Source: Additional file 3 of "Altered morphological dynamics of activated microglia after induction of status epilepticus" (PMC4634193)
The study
The authors use time-lapse two-photon microscopy of acute mouse hippocampal slices to measure how microglial processes move, at rest and after local stimuli, in control mice and in mice 48 h after kainate-induced status epilepticus.

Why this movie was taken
It is the control-animal example for one local stimulus, a glass pipette containing 2Me-ADP, an ATP analog and agonist of the purinergic receptor P2Y12 (100 µM in the methods), inserted in the slice. Controls were PBS-injected littermates. Microglia express eGFP (CX3CR1+/eGFP mice) and appear white on black; the pipette is not labelled in the frames shown. The imaged region is CA1 strata radiatum/lacunosum-moleculare. Single panel; each frame is a maximal intensity projection over a 20 µm stack. The printed clock runs from 01:00 to 53:00 (minutes), 53 frames, so about 1 min apart. Scale bar 10 µm. The pixel size changes during the movie (500, 300 and 200 nm), so the magnification and scale bar length change; this is zooming, not tissue growth.

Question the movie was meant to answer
How, if at all, do microglial processes and cell bodies behave over time around a local source of a P2Y12 agonist in control tissue?

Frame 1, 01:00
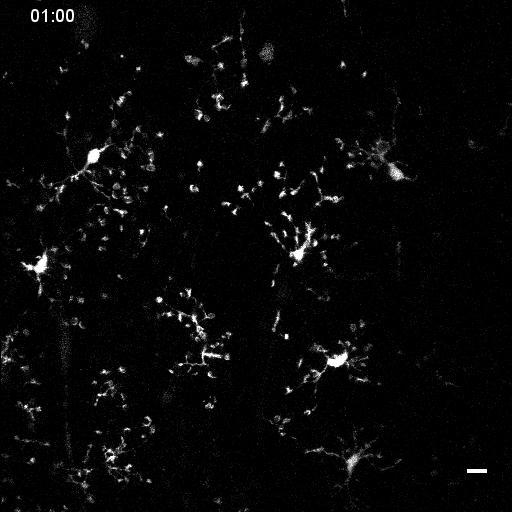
Microglia, the brain's resident immune cells, tile this control CA1 neuropil, and eGFP driven from the CX3CR1 locus fills their cytoplasm. Neurons, astrocytes and vessels surround them but are unlabelled, so the dark tissue is not empty. In healthy brain, microglial somata stay largely in place while actin-driven branches extend and retract, surveying synapses and extracellular space. ATP leaking from damaged or very active cells is hydrolysed to ADP, which activates the Gi-coupled receptor P2Y12; in other work this receptor is needed for directed growth toward damage but not for surveying itself [PMC5783715]. The pipette of 2Me-ADP imitates such a source and tests whether processes, cell bodies or both respond.

At 1 min the microglia keep a ramified, surveying layout: several compact somata lie well apart, each with its own arbor, and no shared point of convergence is evident. Many branches already end in bulbs or small ring- and cup-shaped tips. In the same study's control laser movie, unstimulated branches end mostly in fine filaments and swell into bulbs within about a minute of a lesion, so the bulbs here are probably already a reaction to pipette insertion or agonist, although one frame cannot exclude ordinary exploratory endings. Many tips look detached, probably because their connecting shafts are too thin or dim to detect, or leave the imaged stack. The unlabelled pipette's position cannot yet be inferred from the cells.

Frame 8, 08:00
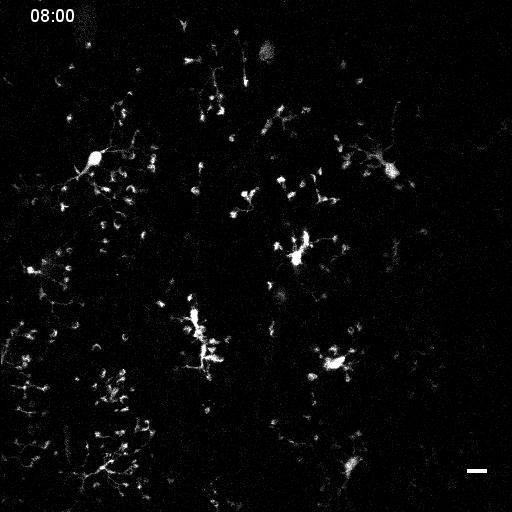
The microglia are remodelling their arbors within minutes, but they have not yet built a clear common front toward one source. Bulbous and cup-shaped tips shift and reshape around mostly stationary somata, as actin turnover would allow. Near the top, processes now show thin shafts ending in compact bulbs, which supports the earlier idea that many "detached" tips belong to dimly filled branches.

Several cells look simpler: the central-right microglia loses much of its fan of branches, and the two below it show fewer long processes. This could be early retraction before P2Y12-directed regrowth, but it could also be a change in imaged depth. The left-hand soma fades gradually between about 2 and 5 min while its fine branches remain, and a branched arbor becomes clearer at lower left, so the tissue has probably drifted through the stack. That soma's loss is therefore not evidence of migration or death, and the brighter central-left trunk need not mean swelling.

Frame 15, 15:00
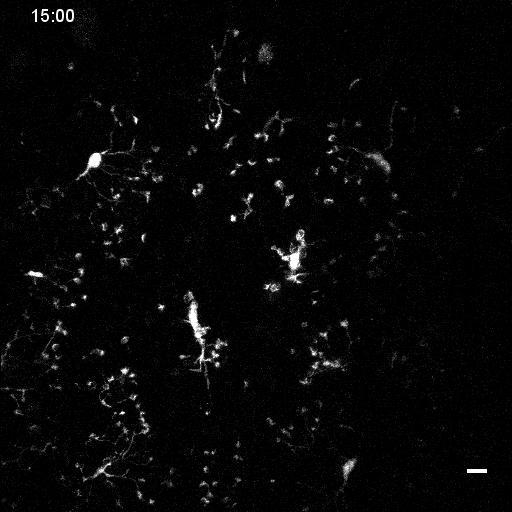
The microglia begin to bias their process tips toward one region, before any continuous front exists. Tips lying roughly 60–90 µm out from the space between the elongated and central-right cells drift inward from all sides between 8 and 15 min, by 0.2–0.3 µm/min on average compared with about 0.1 µm/min earlier and with no matching sideways drift; a few move about 1 µm/min. Tips farther out or nearer in show little bias. Movement from opposite sides fits a shared P2Y12 gradient better than ordinary surveying or tissue drift, though it is still weak.

The central-right microglia is redistributing its processes rather than moving its body. Its soma stays bright and in place while the thin branch on its right disappears between about 13 and 14 min. On its left a bulb becomes linked to the soma by a visible shaft, and from 13 min cup-like protrusions appear abruptly beneath it, probably actin-driven outgrowth. The neighbouring elongated microglia sheds short side projections along its upper trunk and shows a longer thin process below. Other tips swap between compact bulbs and open cups or rings, suggesting that these are changing states of the same endings.

The lower-right soma fades over about 10–13 min while its bulb-tipped branches remain, which fits drift in depth, not migration.

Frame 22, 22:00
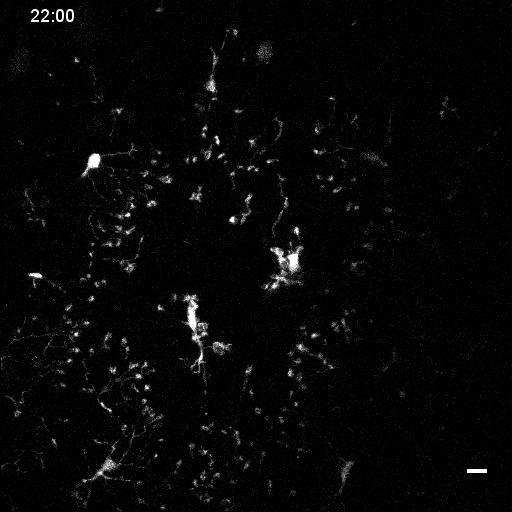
The inward bias of the outer tips now takes visible shape: bulb-tipped processes from several microglia form a loose, incomplete ring around a process-poor area between the upper-left, central-right and elongated cells. The upper tip cluster advances inward, a thin process above the central-right cell lengthens from about 19 min, and more tips appear below. Meanwhile the upper-left soma stays put as its short outward-facing branch shrinks. Different cells orienting toward one area fit a shared P2Y12 gradient better than independent surveying, so the agonist source probably lies there. The ring assembles from the outside: tips 60–90 µm out move inward at about 0.4 µm/min on average and the faster ones near 1 µm/min, whereas tips closer in average less than 0.2 µm/min, so distant processes are gathering behind slower inner ones.

The central-right microglia thickens its inner side and joins the nearby bulb into a broad lamellar front. Beside the elongated microglia, clustered bulbs give way to one rounded cup, probably through actin-driven membrane spreading.

A soma-like body emerges at the top and the lower-left soma brightens as the right-hand somata dim, which suggests continued depth drift rather than migration. Drift may also supply some of the new tips.

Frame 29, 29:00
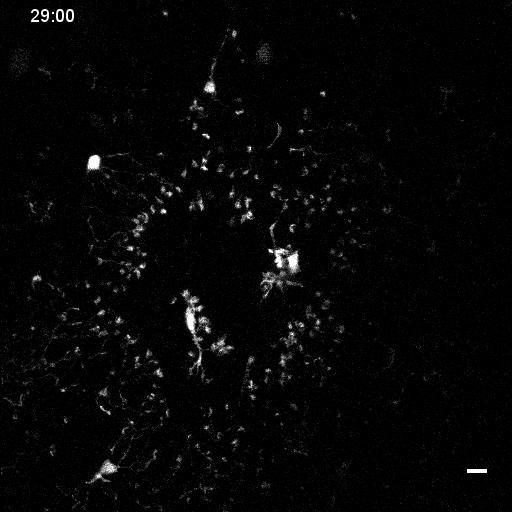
The microglia now show a coordinated, directed response: the loose ring has tightened into a nearly continuous front of bulbous tips from several cells. Upper-left and lower-left tips step inward by several micrometres, and scattered lower-right bulbs gather into a band along the edge. Because these movements come from different sides while visible somata hold position, a shared P2Y12 gradient now explains them better than independent surveying or drift alone. The upper-left microglia loses its outward stub and becomes rounder as its fine shafts feed the front, so it is probably reallocating membrane and actin toward the source.

The two inner microglia narrow down where that source lies. The elongated cell briefly fans out its top, then carries lobes mainly along the side facing the central-right cell, whose lower lamella also spreads inward. Above that cell, the thin process loses its far end while its near end reaches the soma's front.

The centre remains empty, so the processes have not yet arrived. The lower-right soma's fading still fits depth drift.

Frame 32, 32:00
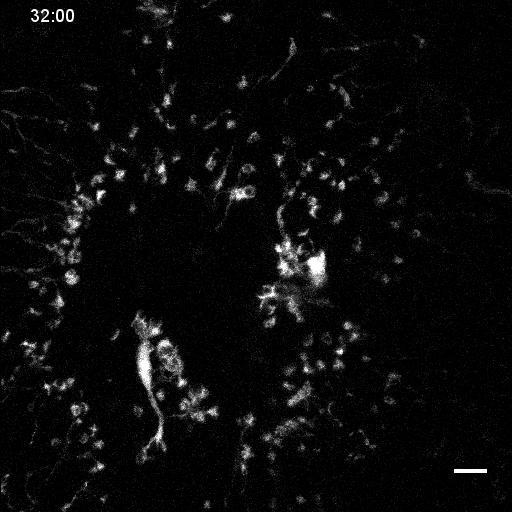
The microglial front keeps closing on the source, by process extension rather than cell migration. Allowing for the jump in magnification at 32 min, the two inner somata remain about 60 µm apart, whereas the inner edge of the left front gains about 3 µm in 3 min and the lower-right tips also move in. That is close to 1 µm/min, the pace already kept by leading tips over the preceding minutes, so the advance is steady. From the upper tip cluster, a fine protrusion now reaches into the empty centre, probably an exploratory, actin-based extension up the P2Y12 gradient; it began as a faint stub at 30–31 min, though finer sampling exaggerates its appearance.

The elongated microglia grows its source-facing lobes into a large, rounded, mesh-like cup, already enlarging at 30–31 min, so this is real membrane spreading. The central-right cell's lower lamella forms a transient ring and then blunt, bulb-ended lobes.

On the left, bulbs sit at the ends of long, roughly parallel shafts, further evidence that they are process tips. The outer somata are now outside the field, so their behaviour cannot be judged.

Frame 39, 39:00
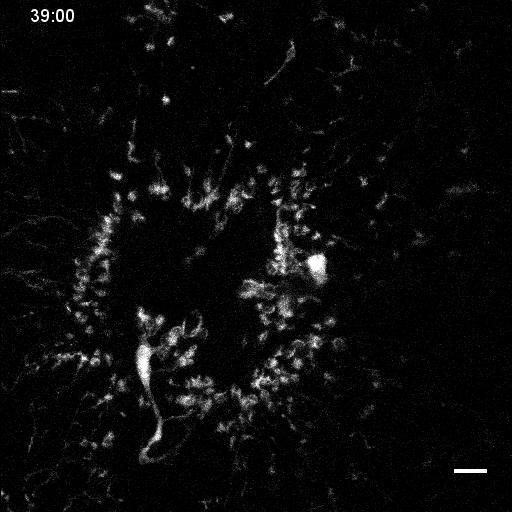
The microglia are now closing the ring decisively: processes advance from several sides while the two inner somata stay fixed, so this is directed process growth rather than cell migration or tissue drift. Tips on the left gain roughly 8–9 µm in 7 min, and the lower-right bulbs converge into a dense arc, whereas the upper tips gain less. Fine radial shafts trail behind the bulbs as the outer right neuropil loses many of its tips, which fits arbors being redeployed up a shared P2Y12 gradient.

The elongated microglia dismantles its mesh-like cup. By 37 min it carries a stalked chain of bulbs ending in a large ring that points toward the centre; the ring starts to open by 39 min. The cup was therefore a transient membrane sheet, probably reshaped by actin into advancing branches. The fine upper protrusion also becomes bulb-tipped, and the central-right cell's lamella pushes inward.

A faint structure brightens in the centre, perhaps a leading tip partly out of the stack; the bulk of the front has not arrived.

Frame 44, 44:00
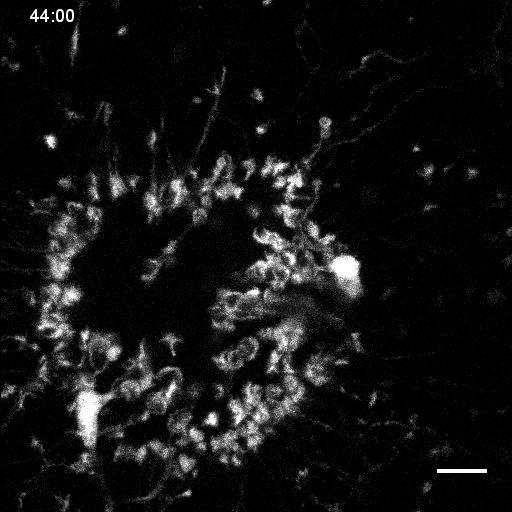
The microglial ring keeps contracting around the presumed 2Me-ADP source, still by process advance: allowing for the zoom at 44 min, the two inner somata remain about 60 µm apart. The left bulbs gain roughly 6–8 µm in 5 min, slightly faster than before, while the upper and lower-right tips gain about 5 µm. Long, parallel shafts trail behind the left front, so these bulbs are the leading ends of processes from cells lying farther out.

The faint central structure now looks like a forked tip on a shaft from the upper front, supporting the earlier leading-tip reading; it brightens mainly from 43 min.

The elongated microglia becomes more polarised. Its trunk facing away from the source thins from about 41 min, probably by retraction, though depth could contribute, while source-facing rings remodel into hooked lobes. The central-right cell's lamella resolves into ring-ended lobes, probably through actin turnover. The centre is still largely unoccupied.

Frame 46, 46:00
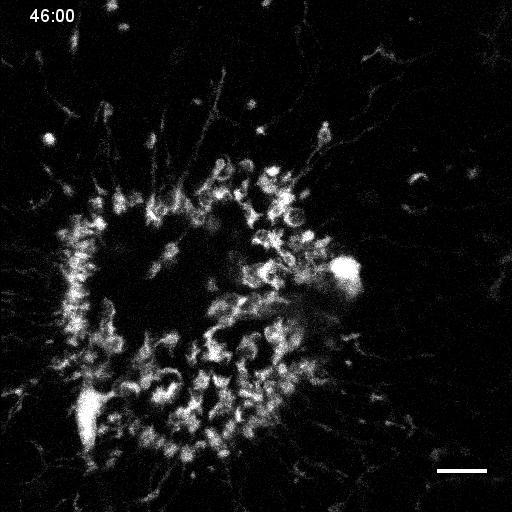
The microglial ring is still contracting and now packs more tightly as its inner gaps fill, while both inner somata remain in place. Since 44 min the left front has advanced about 3 µm, merging from separate clumps into a dense palisade with many fine shafts behind it. Its speed is similar to before, so there is no sign that the response is saturating. Bulbs from the lower and lower-right sides also move inward, closing the gap to the central-right cell's lobes, while the upper front gains less.

The early forked tip does not lead any further: its end narrows from an open ring to a compact bulb and the front closes in behind it. A pioneer branch can evidently stall, so arrival depends on the whole population of processes.

Beside the left front, a lobe probably belonging to the elongated microglia extends about 5 µm, mainly after 45 min, faster than the front itself. Rings continue to open into hooks, consistent with ongoing actin remodelling. The centre remains mostly unoccupied.

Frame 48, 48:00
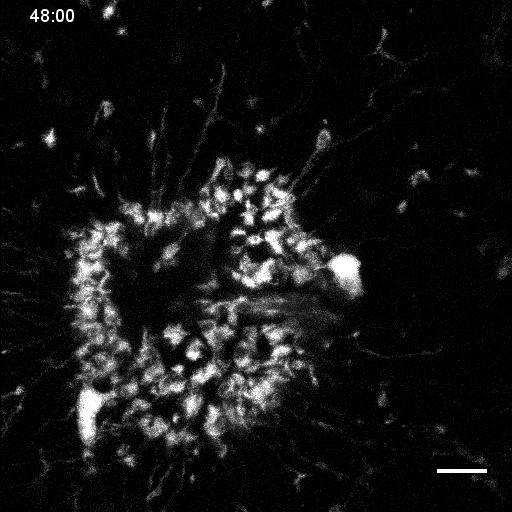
The microglial ring keeps closing and also thickens, as following tips pile up behind the leaders around the presumed 2Me-ADP source. The left palisade's inner edge gains roughly 4–5 µm in 2 min but its rear only 2–3 µm. Part of that widening comes from the elongated microglia's advancing lobe, which flanks the front at 47 min and has merged with it by 48 min. Processes from different cells are thus crowding into one barrier, with no sign yet of slowing.

The upper-right tips shift inward by a few micrometres, and several rings become compact bulbs, probably by actin-driven reshaping. Below, separate bulbs become prominent on the inner face. The central-right cell loses the broad, ring-like lobe at the end of its lamella, leaving short narrow branches there. The fine, parallel strands behind that lobe were already present at 44–45 min and stay in place, so they are the standing base of the lamella rather than new processes; only its leading end is being remodelled, probably by actin turnover.

Both inner somata stay fixed and the early forked tip remains stalled. The central space is smaller but still open.

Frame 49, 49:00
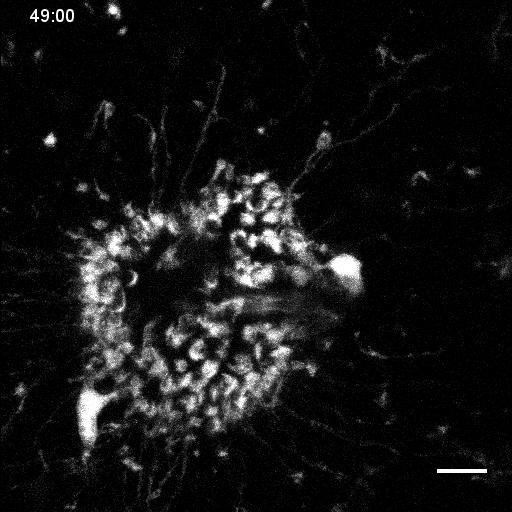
The microglial ring now closes unevenly: the left front still advances, while the lower front mainly compacts from behind. The left palisade moves about 2 µm inward in one minute, close to its earlier pace, and thin crescent-shaped cups open on its inner face. These are probably actin-driven membrane sheets at the leading tips. Below, the inner bulbs barely move, but trailing bulbs close up by roughly 2–4 µm, leaving fine radial shafts behind them. Followers are therefore catching up with leaders there, which may be slowed by crowding or by a locally flatter P2Y12 gradient; one minute cannot tell which.

Between these fronts, a finger-like process lengthens toward the centre by about 2 µm. At the end of the central-right cell's lamella, the short branches give way to a single distinct strand, while the striated base behind it hardly changes and only blurs slightly. The forked tip broadens and dims without advancing. Both inner somata stay put, and the centre remains open.

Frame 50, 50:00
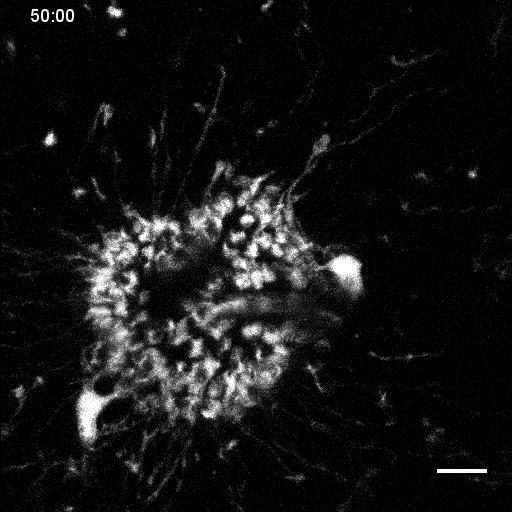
The microglial ring now tightens from both edges at once: the open centre loses roughly 35–45% of its area in one minute, while the rear of the left palisade, the lower front and the upper-right cluster draw in by about 1–2 µm and leave more radial shafts exposed behind them. On the left the inner edge gains about 3 µm, more than the rear, so leading tips there are not being stopped by crowding or by receptor saturation near the presumed 2Me-ADP source. The follower catch-up seen below at 49 min was therefore local. Some of the new inner signal along the upper side is dim and smooth, and could be thin membrane or tips near the edge of the stack.

Tips keep switching shape locally. On the left, the thin crescents give way to a thicker cup and small bulbs, whereas several upper-right rings condense into compact bulbs, probably through actin turnover. The early forked tip fades into the dim signal on the upper side. The central-right cell's strand lengthens by about 3–4 µm into a forked end, perhaps partly by joining a neighbouring process. The finger noted at 49 min is no longer distinct, so its extension was transient. Both inner somata remain fixed.

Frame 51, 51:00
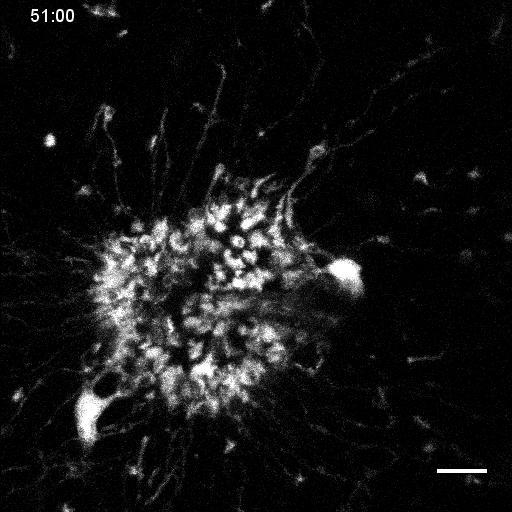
The microglia are now filling the space they had enclosed: in one minute the central gap shrinks to a narrow, irregular cleft between opposing processes. Dim, fine tips spread inward from the left palisade, whose inner edge gains about 2–3 µm, while upper-right bulbs shift roughly 2–4 µm toward the centre. The outer left edge gains only about 1 µm. The leaders thus keep their pace into the last few micrometres, which argues against a block by crowding or P2Y12 saturation. The new inner signal is faint, so it may be thin membrane or tips entering from the edge of the stack rather than a solid front.

The central-right cell's forked strand breaks up into several rounded lobes that now occupy the middle, probably by actin remodelling of its end, though other cells' tips may contribute. Long shafts above the ring still trail outward, and both inner somata stay fixed: the processes are reaching the presumed 2Me-ADP source without their cell bodies.

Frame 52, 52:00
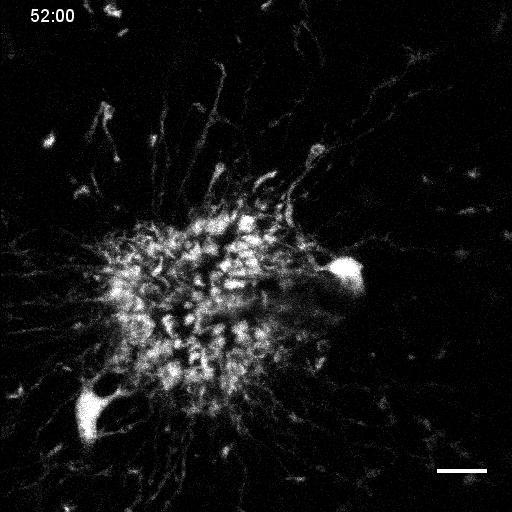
The microglia turn their ring into a nearly continuous mass of process endings. Over this minute the narrow central cleft breaks into small, scattered gaps as dim signal and a few compact bulbs occupy it from the left and below. Because this is a projection through 20 µm, tips from opposing cells could overlap without touching, so contact is not established.

The mass also shrinks from outside. The rear of the left palisade and parts of the lower and upper fronts move inward by roughly 2–3 µm. At the upper left, bulbs give way to a fringe of fine shafts, as expected when tips advance and leave their stalks behind. The upper-right rings and bulbs pack into a denser cluster in which single endings are hard to follow, probably through crowding and continued actin remodelling.

Both inner somata, and the elongated cell's looped base, stay in place. Compaction at this pace suggests the processes still sense the presumed P2Y12 gradient even as free space runs out.

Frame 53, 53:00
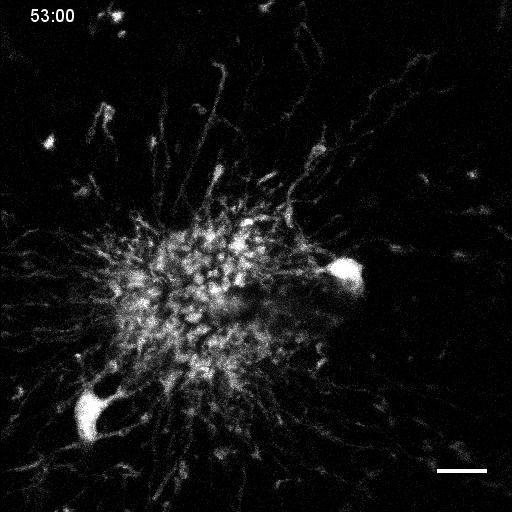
The microglia have now largely filled the space around the presumed 2Me-ADP source: the scattered gaps of 52 min close into a tight mosaic of compact endings separated by narrow dark seams. The seams suggest that neighbouring tips pack together while staying separate, although overlap in depth could hide or mimic contacts. One darker notch remains facing the central-right cell, so filling is not quite complete.

The mass still draws in from outside. Its left and lower rims recede by roughly 2–3 µm and fray into radial shafts, as expected when bulbs advance and leave their stalks exposed. Several distant shafts sharpen together, so a small depth shift may contribute; the elongated microglia's clearer lower branch is therefore not certain growth.

Both inner somata remain fixed to the end. The response in this control tissue is thus directed process convergence without visible cell-body migration, consistent with P2Y12 chemotaxis, though this movie alone does not test the receptor.

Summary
Microglia survey neuropil with motile, actin-driven branches. In other work, ADP acting on P2Y12 steers these branches toward damage, while surveying itself does not need the receptor [PMC5783715]; here 2Me-ADP imitates that signal. At 1 min the ramified cells show no shared target. From about 8–15 min, tips 60–90 µm out drift weakly inward from all sides, while nearer cells reshape bulbs and cups around stationary somata. By 22 min tips from several cells form a loose ring around a process-poor area, which becomes a nearly continuous front by 29 min. From 32 to 50 min this front contracts at both its inner and outer edges, trailing thin shafts, while two inner cells remodel cups into source-facing lobes. The centre fills from 51 min, and by 53 min a dense mosaic occupies nearly all of it. The inner somata stay about 60 µm apart from 29 min to the end. Convergence therefore fits arbors redeployed up a shared agonist gradient, probably by cytoskeletal extension and retraction.

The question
Microglial processes from several cells converge over tens of minutes on one area, presumably the pipette tip, while visible cell bodies do not migrate there. The movie answers the behavioural question clearly for this field: compare 1 min (no focus), 15 min (weak inward bias), 29 min (ring), 44 and 50 min (contraction) and 53 min (filled). Soma stability is best supported for the two inner cells; outer somata leave the zoomed field, and some earlier fading reflects depth drift. The mechanism is only partly answered. The pipette is not visible, and no vehicle pipette or P2Y12 blocker is shown, so injury-released ATP could contribute. In another laboratory's hippocampal slices, control microglia also closed as a narrowing circle around an ATP pipette, and a pipette without ATP evoked no directed motility [PMC6498419], which makes insertion alone an unlikely cause. One slice cannot show how typical the timing is; in the companion kainate movie the mass is filled by about 24 min, also with visible somata in place.

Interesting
The inner edge of the left front speeds up, from roughly 1 µm/min near 32 min to about 1.6 µm/min over 34–48 min and 2–3 µm/min by 48–51 min. Leading tips already move near 1 µm/min at 15–31 min, however, and the rear of the front shows no steady acceleration (about 1–2 µm/min). Part of the speed-up may therefore be moving tips overtaking static ones; a steeper gradient near the source, or signals relayed between microglia, could add to it. I am moderately sure of the edge's speed-up, less of the cause. Tracking tips in 3D with an ATP sensor, with and without apyrase, would test it; 2Me-ADP may itself be degraded.

Tips alternate between bulbs, rings and open cups while advancing. Bulbs also appear within about a minute of a laser lesion in the study's control laser movie, so they probably mark responding tips. They may be actin sheets that sample the gradient or engulf material. The shape changes are clear, their function is a guess. LifeAct imaging, Arp2/3 inhibition and fluorescent cargo would help.

Converging endings stay separated by dark seams at 53 min, while the outer right neuropil loses roughly half its tips between 28 and 40 min. Contact repulsion may persist despite attraction, and surveillance elsewhere may fall. Confidence is low to moderate, given projection and drift. Two-colour mosaic labelling, electron microscopy and washout imaging with deeper stacks could test both.

